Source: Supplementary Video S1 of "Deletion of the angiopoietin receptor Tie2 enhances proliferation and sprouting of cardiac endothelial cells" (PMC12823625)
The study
The authors delete the receptor tyrosine kinases Tie1, Tie2 or both from endothelial cells of adult mice and examine the vessels of heart, kidney and lung. In parallel, they silence TIE1 or TIE2 in cultured human umbilical vein endothelial cells (HUVECs) with lentivirus-delivered shRNA and study cell shape and migration.

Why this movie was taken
It is the control of a set of three; the other two show HUVECs given shRNA against TIE1 or TIE2. Here the HUVECs received lentivirus with a scrambled shRNA. It is a single greyscale panel that looks like phase contrast (the method is not stated in the available text), with no fluorescent marker. The paper cites the set for a monolayer wound closure assay, but the first frame shows scattered separate cells, so whether and when a wound is made in this file is unsure. No clock or scale bar is visible in the first and last frames, and the frame interval is not known.

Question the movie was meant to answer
How do control endothelial cells look, move and occupy the dish over time, as a reference for cells with TIE1 or TIE2 silenced?

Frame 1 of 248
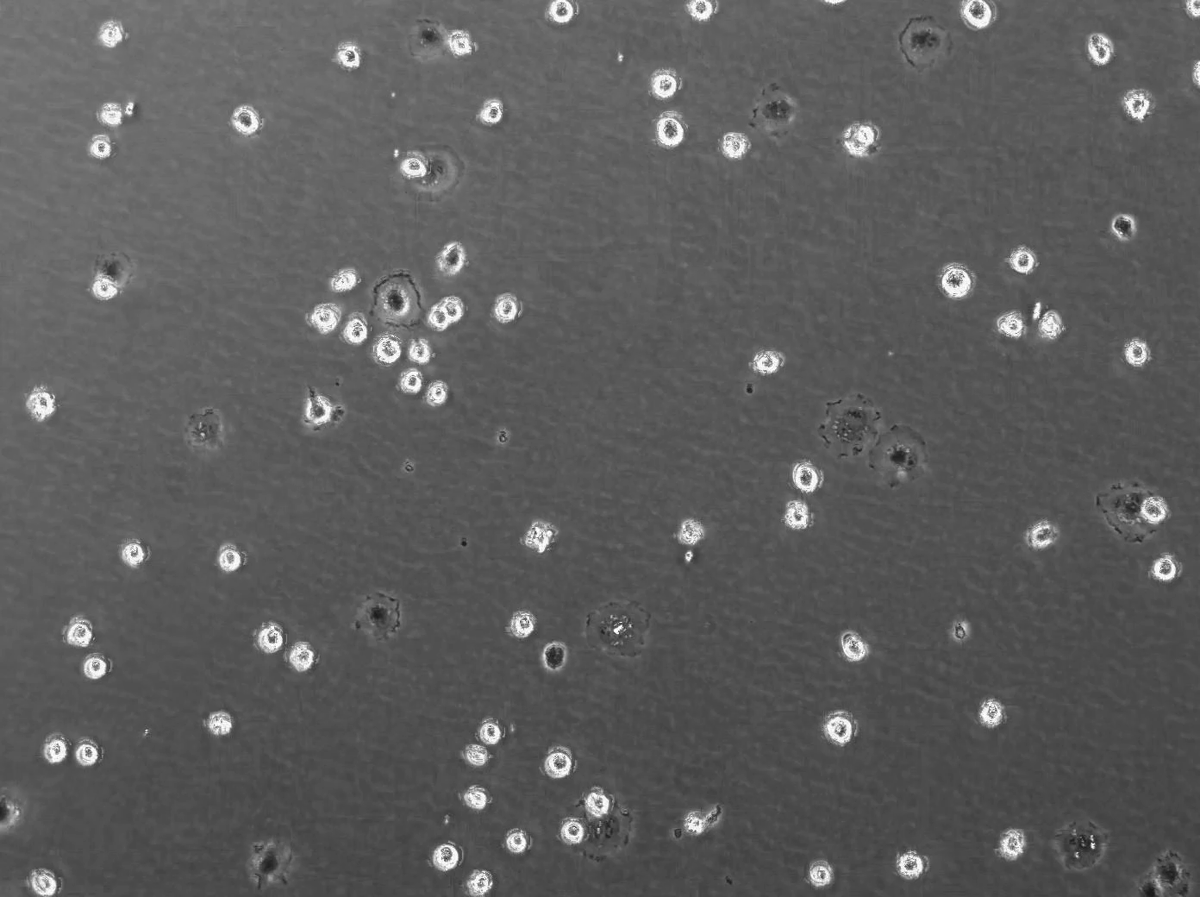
These human umbilical vein endothelial cells have probably just been plated and are only beginning to attach. Most are still round and strongly refractile in what looks like phase contrast, as expected of cells whose cortical actomyosin keeps them tall and compact after detachment. A minority have already flattened into thin discs around a thicker, granular centre, and their scalloped dark rims suggest ruffling lamellipodia all the way round, so they are spreading without a front or rear yet. Some round cells could instead be dying or poorly attached; only their later behaviour will tell.

In endothelial cells generally, integrins bind the matrix and signal through Rac to branched actin, which pushes the membrane outward; polarised cells then crawl, and on meeting they join through VE-cadherin into a monolayer. TIE2 is the angiopoietin receptor and TIE1 its partner, and together they influence survival, junctions and matrix adhesion through pathways such as PI3K–AKT. The scrambled shRNA should leave both receptors in place, so these cells set the baseline for shape and motility.

The cells are sparse, with a few loose clusters and wide bare substrate between them. There is no monolayer and no wound, so what can be tested from here is spreading, migration and contact formation.

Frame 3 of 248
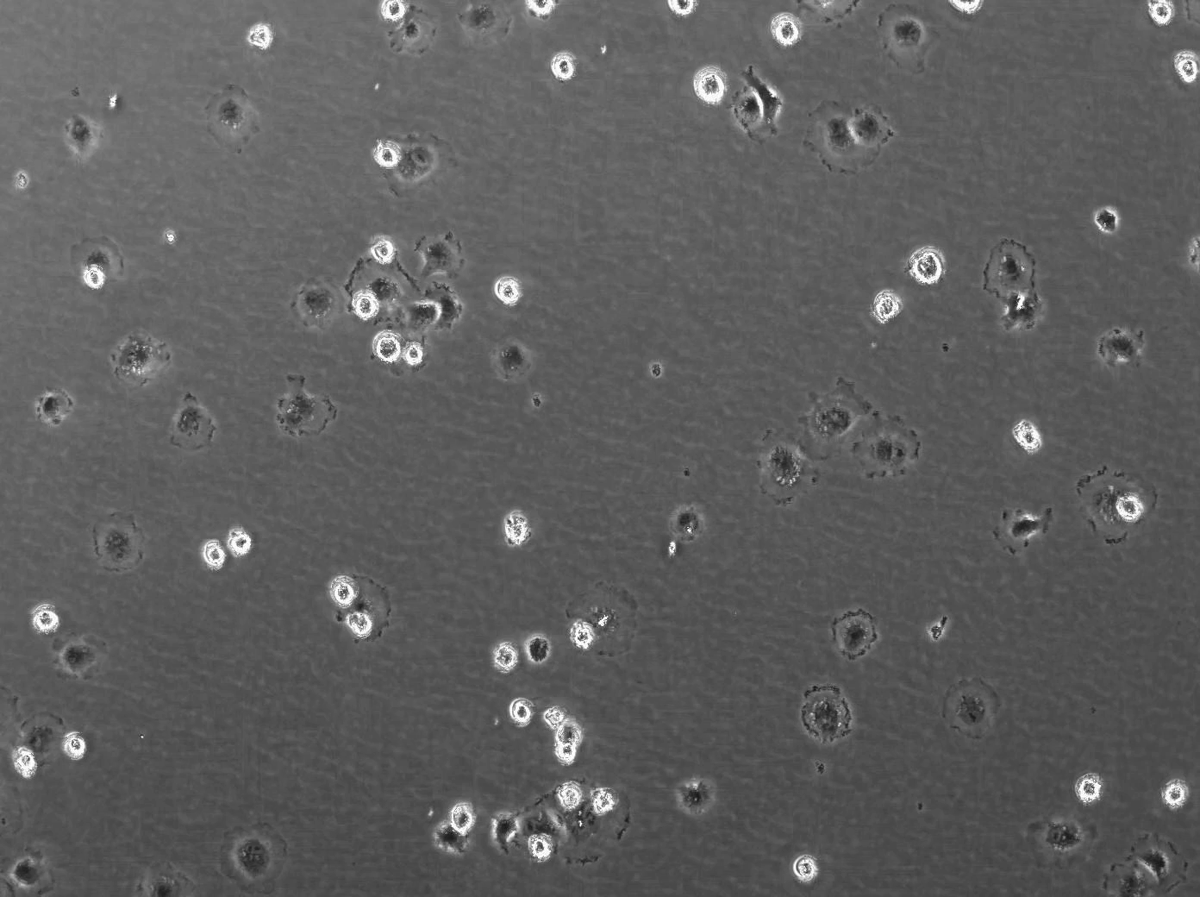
The control HUVECs are now spreading rapidly onto the substrate. Many cells that were round and refractile have become thin discs with a dark, granular centre, several at almost unchanged positions, so they flattened where they had landed. This shows that those cells were viable and merely unspread, though the remaining round ones are still undetermined. Probably new integrin adhesions are driving branched actin at the rim while cortical tension relaxes. The ragged margins still run nearly all the way round most discs; a few cells have a single blunt projection, perhaps the first asymmetry, but not yet a clear front and rear.

Spread cells largely hold their positions, whereas some round cells now sit on or against flattened neighbours. Weakly anchored cells probably drifted or rolled there rather than crawled. Some spread cells also touch, as in a group of three, but junction formation cannot be judged without a marker. Most of the substrate remains bare.

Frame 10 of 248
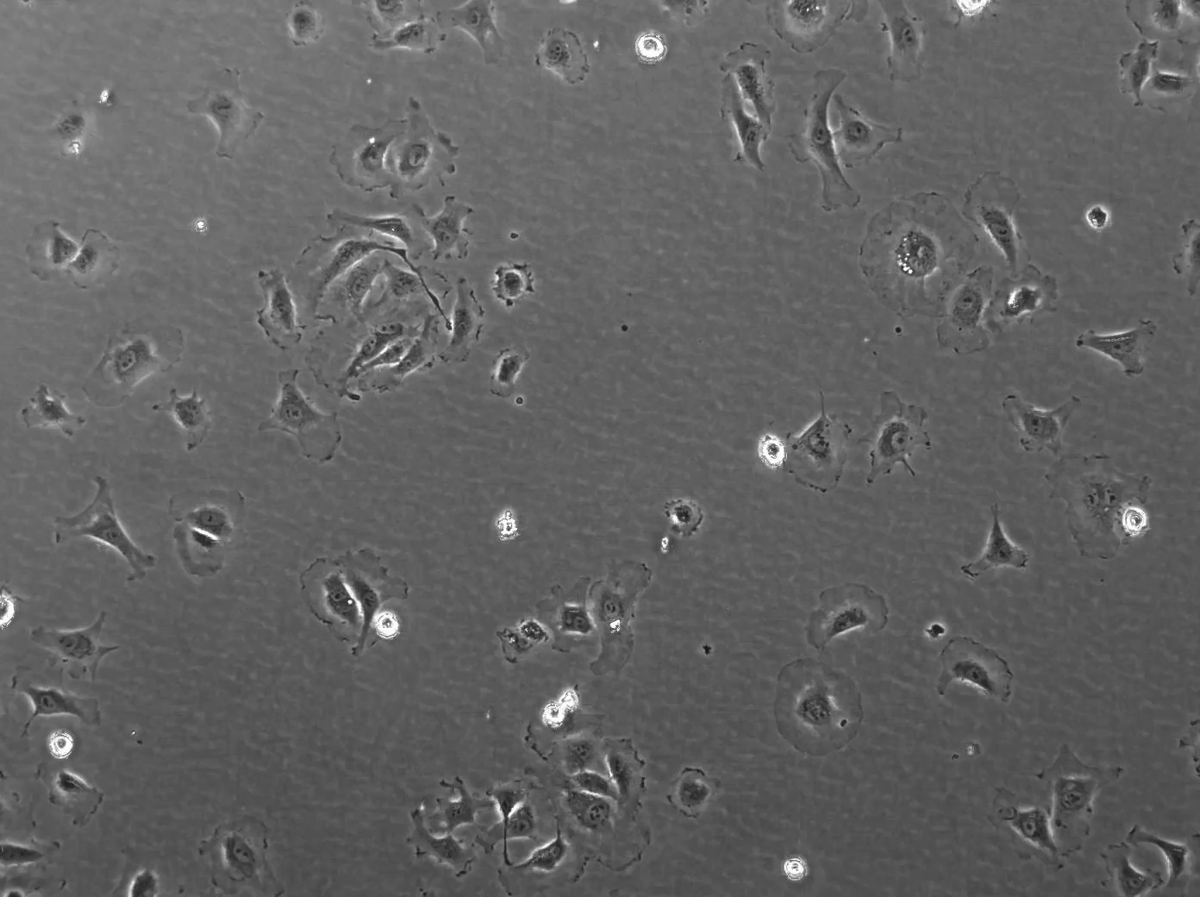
Most of these control HUVECs have finished attaching and are now breaking symmetry. The bright round cells have dropped to a small minority, so most of those left undetermined earlier were viable and just slower to spread. One large round cell became a broad disc around bright, vacuole-like granules. Many former discs now have a wide lamella opposite a narrow or concave edge, or several tapered corners, and some have shifted position. Probably Rac-driven actin is confined to one side while RhoA–myosin contraction pulls in the rest, though some cells remain radial discs.

In the clusters, cells that landed together have flattened side by side, some stretched and curved around neighbours. This suggests adhesion, but the earlier group of three has loosened, so contact is not yet lasting. One cell of that trio has rounded up again, either entering mitosis or losing adhesion; division would settle it. A few cells never spread, including one that has shrunk into a granular remnant and is probably dying.

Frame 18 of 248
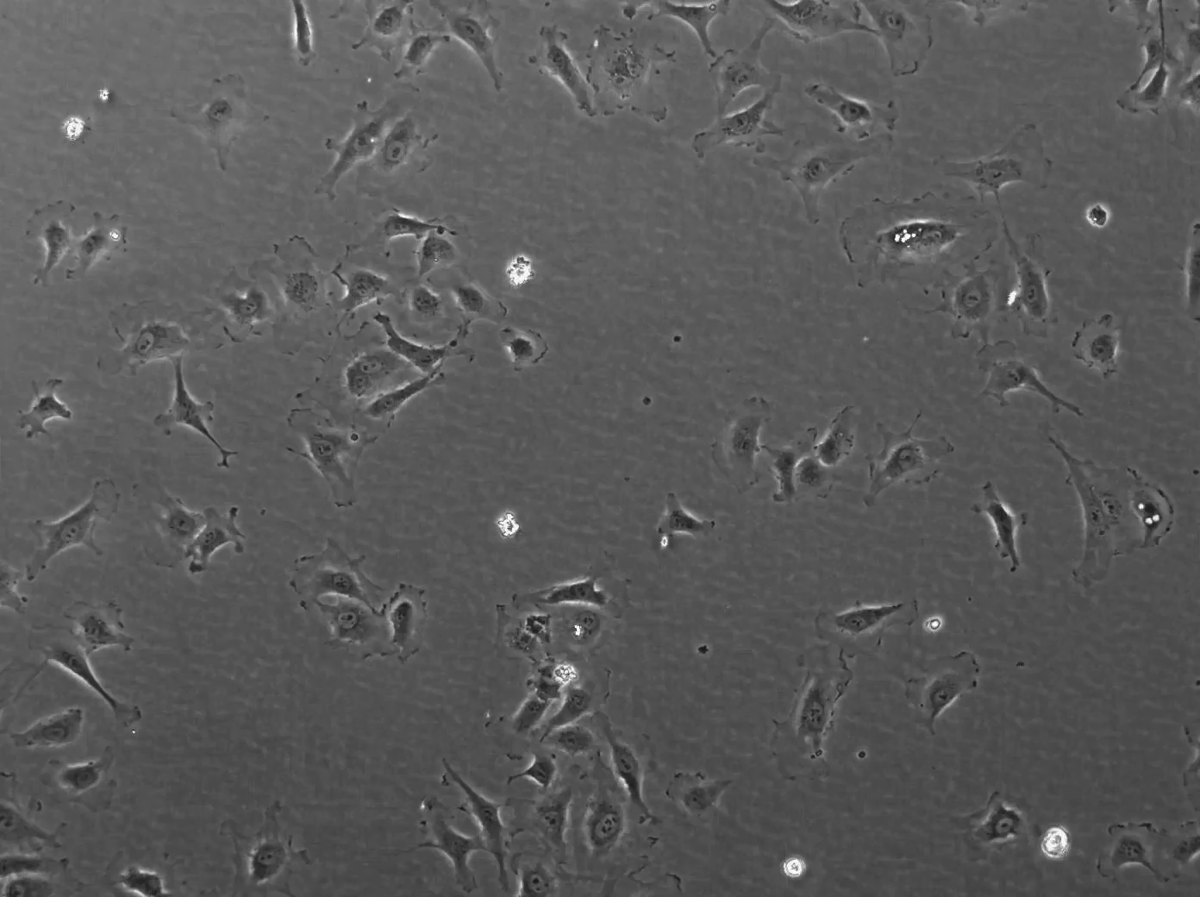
These control HUVECs are now both crawling and dividing. In the most telling group, a round cell beside a flat neighbour splits into a doublet and its daughters flatten; the neighbour then rounds, splits and respreads too, so two cells have become four. Some rounded cells are therefore mitotic, not just slow to attach. About two frames in every five repeat the one before, and each of these divisions takes only a few distinct images; if mitosis lasts about an hour, distinct images are probably tens of minutes apart. Other round cells simply spread late, one becoming a broad, vacuolated sheet.

The largest cluster holds its tight, parallel array at first, then opens into loosely touching cells pointing different ways, around one broad cell that shows two nuclei side by side. Contacts are still reversible: protrusion and contractility at free edges probably outpull immature junctions. Elsewhere, several radial discs have stretched into spindles or tailed cells, as front–rear polarity predicts.

One ruffled cell near that cluster has contracted into a bright, blebbed body. It may be dying, or its cortical contraction may simply have overcome weak adhesion for now. Bare substrate still dominates, with no wound.

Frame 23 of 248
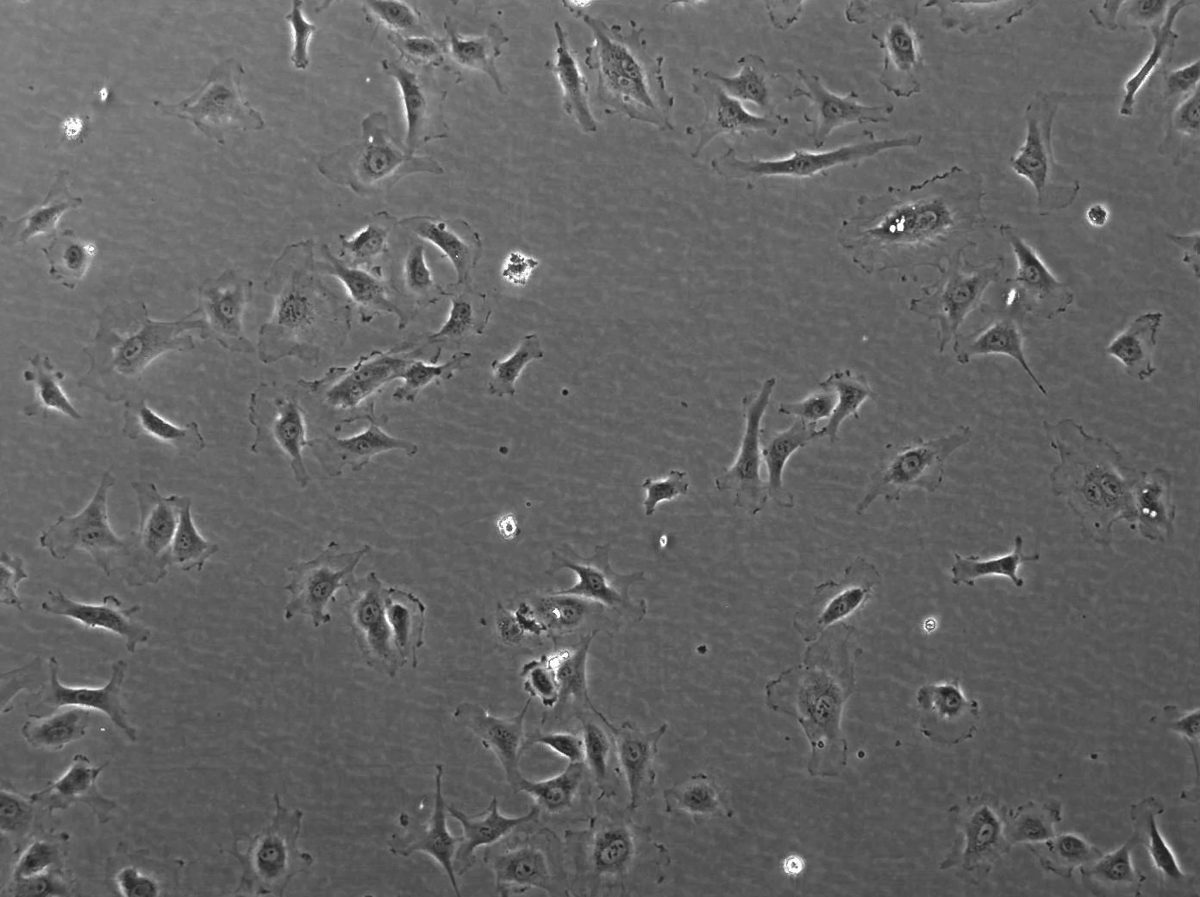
The control HUVECs are now mainly remodelling their polarity rather than advancing together. Left of centre, a spindle with a long thin tail retracts it, shrinks to a compact body and re-forms as a crescent with a thin lamella. Probably RhoA–myosin contraction peels off the rear adhesions, and Rac-driven protrusion then restarts elsewhere. In the upper right, by contrast, a cell stretches into a very long spindle, so polarity is held for different lengths of time in neighbouring cells.

Near the lower right edge, the bright round cell gives way to two flattening cells, best explained as division; its daughters extend a loose row. Another spread cell nearby has drawn in and thickened, which could be mitotic entry or weakening adhesion.

Contacts remain selective and short-lived: one member of a trio pulls away while the other two stay pressed together, and a spindle detaches from a broad cell in the largest cluster. Bright compact bodies persist without respreading in these frames, so they may be dead, but stalled living cells would look the same. Wide bare areas still separate the groups.

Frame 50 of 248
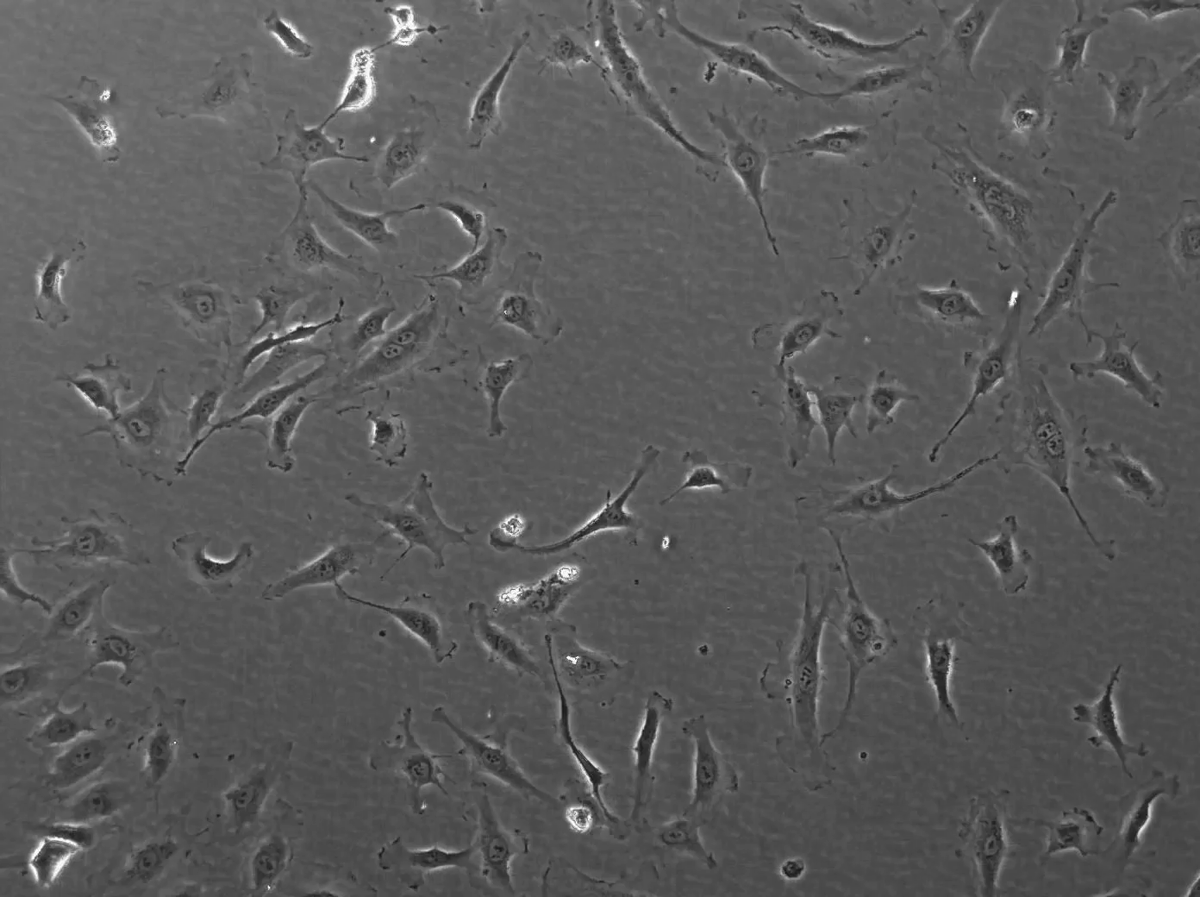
The control HUVECs are now mostly migratory, elongated cells, and division is adding to their number. In the largest cluster, a refractile doublet and then two more rounded cells give way to several small spread cells, best explained by mitosis. Their neighbours gather around a broad, fairly stationary cell that carries two nuclei throughout, and stretch parallel to it. Contact guidance or shared adhesion could produce this alignment, but gaps remain, so it is not yet a monolayer.

The blebbed body beside that cluster turns out to be alive. It lengthens, loses its brightness and within about two image steps is a flat cell with a lamella. Blebbing was therefore a reversible state here: cortical contraction probably won until adhesion was re-established.

Across the dish, many cells form long spindles with thin tails. Probably protrusion at the front outpaces release of rear adhesions. The pair left pressed together from the earlier trio now separates, drawing out a thin process, so even its longer-lived contact is reversible.

Several other bright bodies still do not spread; one turns dark in place, consistent with a dead cell losing membrane integrity. Another has shifted with a crawling cell.

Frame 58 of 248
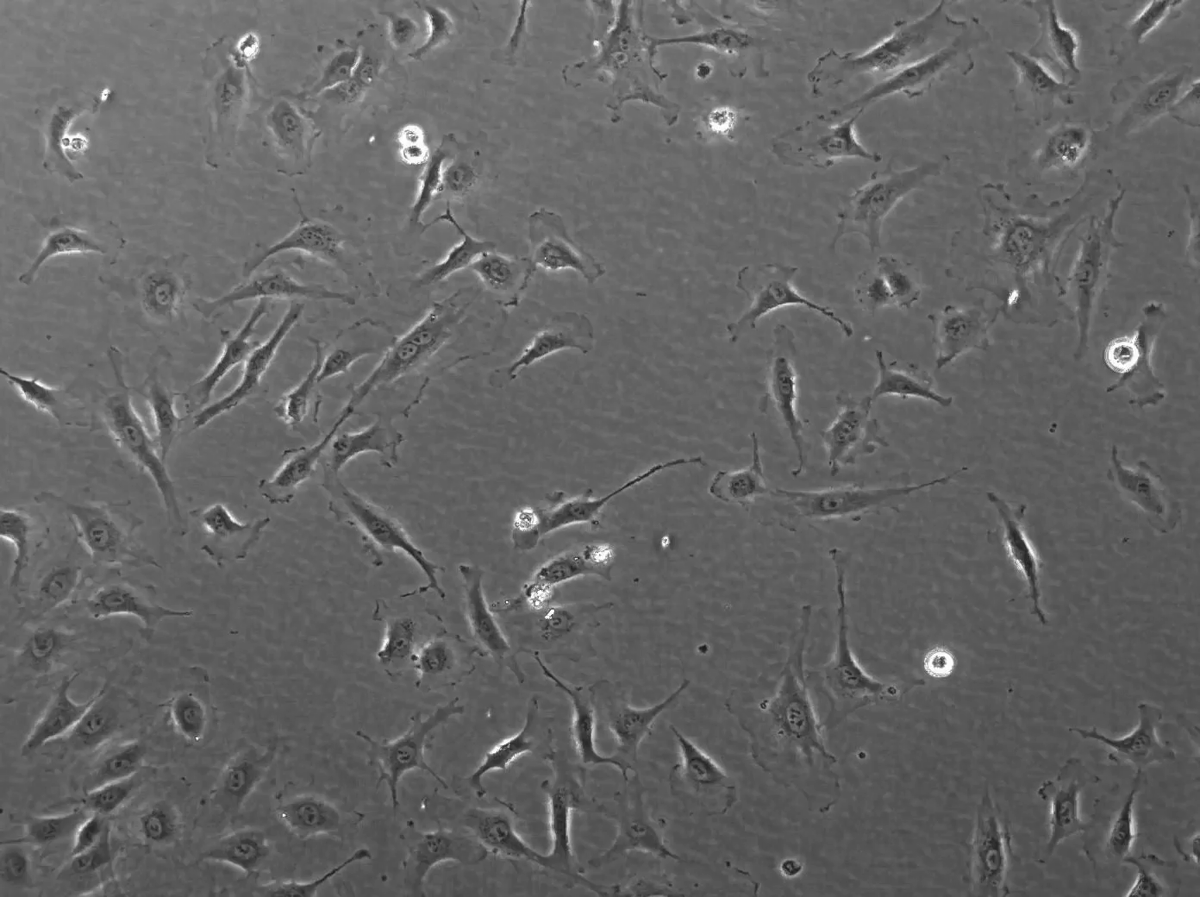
The control HUVECs are still proliferating while they crawl. One cell right of centre rounds up, stays round for two distinct images, is a doublet in the next and has flattened as two daughters by the current frame. If rounding to cleavage takes about an hour, distinct images are perhaps 20–40 minutes apart; two in every five frames only repeat the previous one. A second rounded cell, upper left, has just become a bright doublet. Three others have rounded and are probably mitotic, though the one near the top has stayed round longer and could be arrested or detaching.

In the centre, a spindle reaches a small neighbour and holds it by a thin bridge for several frames. The two then part, and the spindle's body draws back, leaving a slender process. Probably contractility outpulls an immature junction, as before. The very long spindle at the top also collapses into a broad, multi-lobed cell within a few frames, suggesting abrupt rear release after slow stretching.

The largest cluster's alignment has loosened as neighbours leave its broad cell, so it was not settling into a monolayer.

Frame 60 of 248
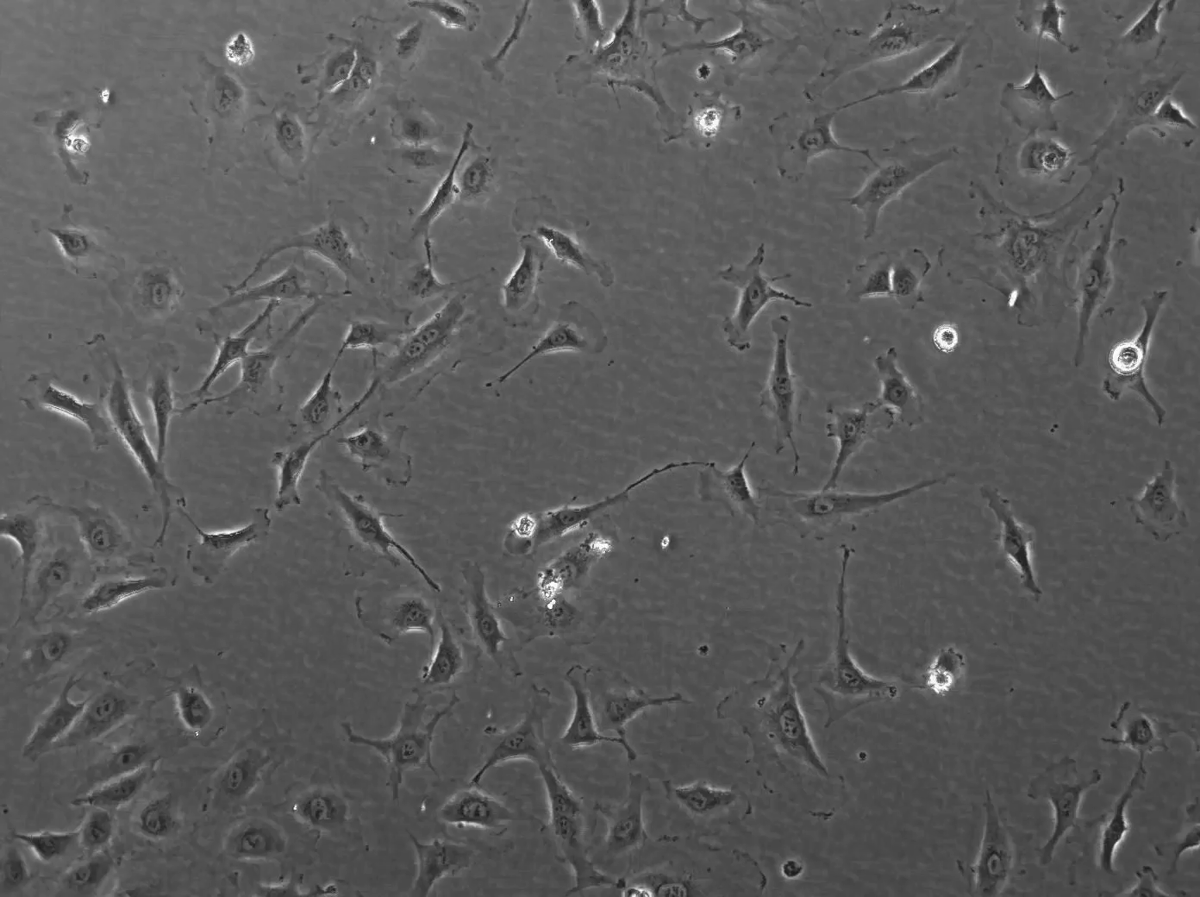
These control HUVECs complete one division and keep exchanging neighbours. The upper-left doublet has flattened into two small, pale cells, confirming mitosis, and the earlier daughters right of centre are widening side by side. Near them a spread cell has rounded up, probably entering mitosis. The isolated round cell at lower right has instead become irregular, with a flat dark lobe beside a bright mass; a daughter spreading ahead of its sister, uneven respreading of one cell and blebbing death are all possible.

In the upper-centre trio, one cell leaves its partner and is now linked by a thin process to a spindle, while the middle cell sits against its other neighbour. The central spindle's slender process meets its small neighbour again, so that separation was not final. Probably filopodial contacts re-form easily but rarely mature.

The first frame of this interval repeats the one before, as two in every five do, so all this change happens within a single image step, probably some tens of minutes.

